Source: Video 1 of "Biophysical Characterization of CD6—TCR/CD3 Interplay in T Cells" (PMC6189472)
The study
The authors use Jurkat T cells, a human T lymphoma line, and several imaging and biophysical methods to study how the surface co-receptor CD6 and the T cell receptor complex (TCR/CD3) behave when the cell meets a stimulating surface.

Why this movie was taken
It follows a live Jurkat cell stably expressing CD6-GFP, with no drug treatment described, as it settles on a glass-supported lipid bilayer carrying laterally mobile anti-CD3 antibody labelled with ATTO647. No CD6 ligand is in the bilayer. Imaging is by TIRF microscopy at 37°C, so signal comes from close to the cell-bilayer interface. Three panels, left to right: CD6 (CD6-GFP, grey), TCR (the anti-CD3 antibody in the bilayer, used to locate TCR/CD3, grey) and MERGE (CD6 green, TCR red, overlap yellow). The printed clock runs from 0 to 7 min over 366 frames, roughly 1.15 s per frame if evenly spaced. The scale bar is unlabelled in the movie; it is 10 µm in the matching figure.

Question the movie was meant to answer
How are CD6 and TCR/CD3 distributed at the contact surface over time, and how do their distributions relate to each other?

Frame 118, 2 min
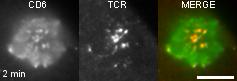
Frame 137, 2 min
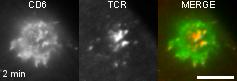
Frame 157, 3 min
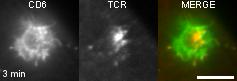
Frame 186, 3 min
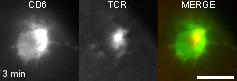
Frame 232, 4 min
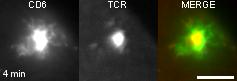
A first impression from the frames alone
CD6 surges into a one-sided crescent beside the TCR/CD3 core, then recentres on it. Seen: CD6 is fairly even over the contact at frames 137-147. It brightens over the upper core by frames 157-167, becomes a display-saturated crescent offset toward the outer flank by frames 178-188, and is a compact body over the core by frames 220-232. Earlier (frames 84-137) the core gained anti-CD3 without matching CD6, so the relationship seems to have two phases. Inference: bunched membrane is the simplest cause, but polarised delivery of intracellular CD6, or CD6 flow toward a signalling pole, could give the same rise. The offset at first argues against simple one-to-one co-clustering.

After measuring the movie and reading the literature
CD6 piles up beside receptor core during contraction
In the one T cell filmed, CD6 brightens first beside an already formed receptor cluster and only later sits on top of it, at the time the cell is pulling in its contact; gathered membrane is the likeliest but untested cause.

The event is real in the one untreated cell available. By frame 137 a compact TCR/CD3 core exists while CD6 is fairly even over the contact. CD6 then brightens at the upper margin of the core (frames 157-167), runs down its right flank as a saturated crescent (176-192), and finally covers it. The saturated body lies 6-7 px above the core centroid, then up to 2.4 px (0.65 um) to its right with about 40% outside the core; channels are registered within 0.5 px. Recentring is slower than claimed: about 29% is still outside at frames 220-232, 8% by 301.

Two phases are also seen. Between frames 85 and 125 core TCR doubled while CD6 rose 17% and the footprint changed little. CD6 then more than doubled as the footprint lost over a third of its area. Half-change frames are 128 for TCR, 143 for footprint and 158 for CD6.

The cause is untested. The deciding test, a membrane marker with unsaturated data, cannot be run here. One prediction of edge bunching that I could test failed: across eight sectors, CD6 gain did not follow edge retraction (rho -0.26 to 0.21), and one sector brightened strongly with little retraction. I therefore keep contact contraction as the best account at about 60%, not higher. Its support is the timing, retraction of the upper-right edge onto the core, a second CD6 band on the lower contracting edge where TCR is about a fifth of its core value, though not zero, and the signal budget: before clipping, loss elsewhere exceeded gain near the core in 9 of 9 analysis settings. After about frame 160 clipping makes the budget silent, so delivery of an internal CD6 pool is not excluded. Binding to TCR clusters probably adds to it, but the right flank gained much CD6 where TCR was lowest of eight sectors.

Video 2, with cytochalasin D, has no contraction, core or crescent, but differs in time and gain; it is neither repeat nor matched control.

The source paper shows this cell in Figure 3D, where the 5 and 6 min panels contain the lopsided body, and plots its central CD6 rise in Supplementary Figure 3A; the other two cells rise less, shape not shown. It explains the rise as continuous recruitment. Contact contraction on bilayers is established, and a surface-then-vesicle sequence is known for LAT. What remains new is small: flank-first arrival and a lag, in one cell. It is a caution that late overlap need not all be co-recruitment.

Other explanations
1. CD6 recruitment to TCR clusters by binding (the paper's view). Likely contributes: fine structure in the two channels correlates at 0.47-0.58 before the event, and the lower sector is high in both. Against it as main cause: the lag, the flank-first position, and the right sector with strong CD6 gain and lowest TCR. About 17%.
2. Polarised delivery or approach of an intracellular CD6-GFP pool. A later vesicle phase is known for LAT. The failed sector test leaves more room for it; no added signal is needed before frame 157, but clipping hides any later input. About 15%.
3. Active CD6 flow or anchoring at a signalling or uropod-like pole. No direct evidence, not excluded. About 5%.
4. Display or optical artefact. Clipping flattens the body, but the onset precedes most clipping, registration is within 0.5 px, and an outside spot stays 9-14 grey levels above background over frames 130-202. About 3%.

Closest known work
Nearest: PMC6189472 (opened; source), same cell and same central CD6 surge, shown and plotted. Left as new: only the flank-first position and the lag behind TCR, in one cell.
PMC3421155 (passages read): mouse T cells on ICAM-1/pMHC bilayers show a distinct contact contraction needing myosin IIA, and cSMAC failure is attributed to failed contraction. Same contraction; no CD6 seen in the passages.
PMC7049817 (passages read): T-cell synapses lose radial symmetry with loss of WASP foci; about 20 min, migratory cells.
PMC5964120 (passages read): surface LAT first, vesicular pool later. Same two-phase shape, different molecule, vesicles imaged directly.
PMC5900011 (keyword passages): no relevant membrane control found.
PMC6376265 (abstract in search only, not opened): CD6 cytoplasmic peptide binds ERM proteins, a possible actin link.
PMC3290643 (Yi 2012, Jurkat actomyosin flow): not openable.

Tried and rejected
Sector-wise gain against retraction: no relation, counts against local edge bunching. At threshold 115 several sectors gave negative retraction, so edges are threshold-dependent. Sector half-rise times (frames 141-168) do not follow retraction either: the 180-degree sector is earliest and gained only 46, and the most retracted, 315 degrees, is latest. Steepest-gradient edge tracking jumped between edge and core; discarded. Censored Gaussian fits to recover clipped CD6 were poor (rms 18-26 grey levels at frames 177-245); not used. The merge green channel does not rescue clipping. Near-core CD6 correlates -0.97 with footprint and +0.93 with TCR, which does not discriminate between smooth trends. First registration script failed and was replaced.

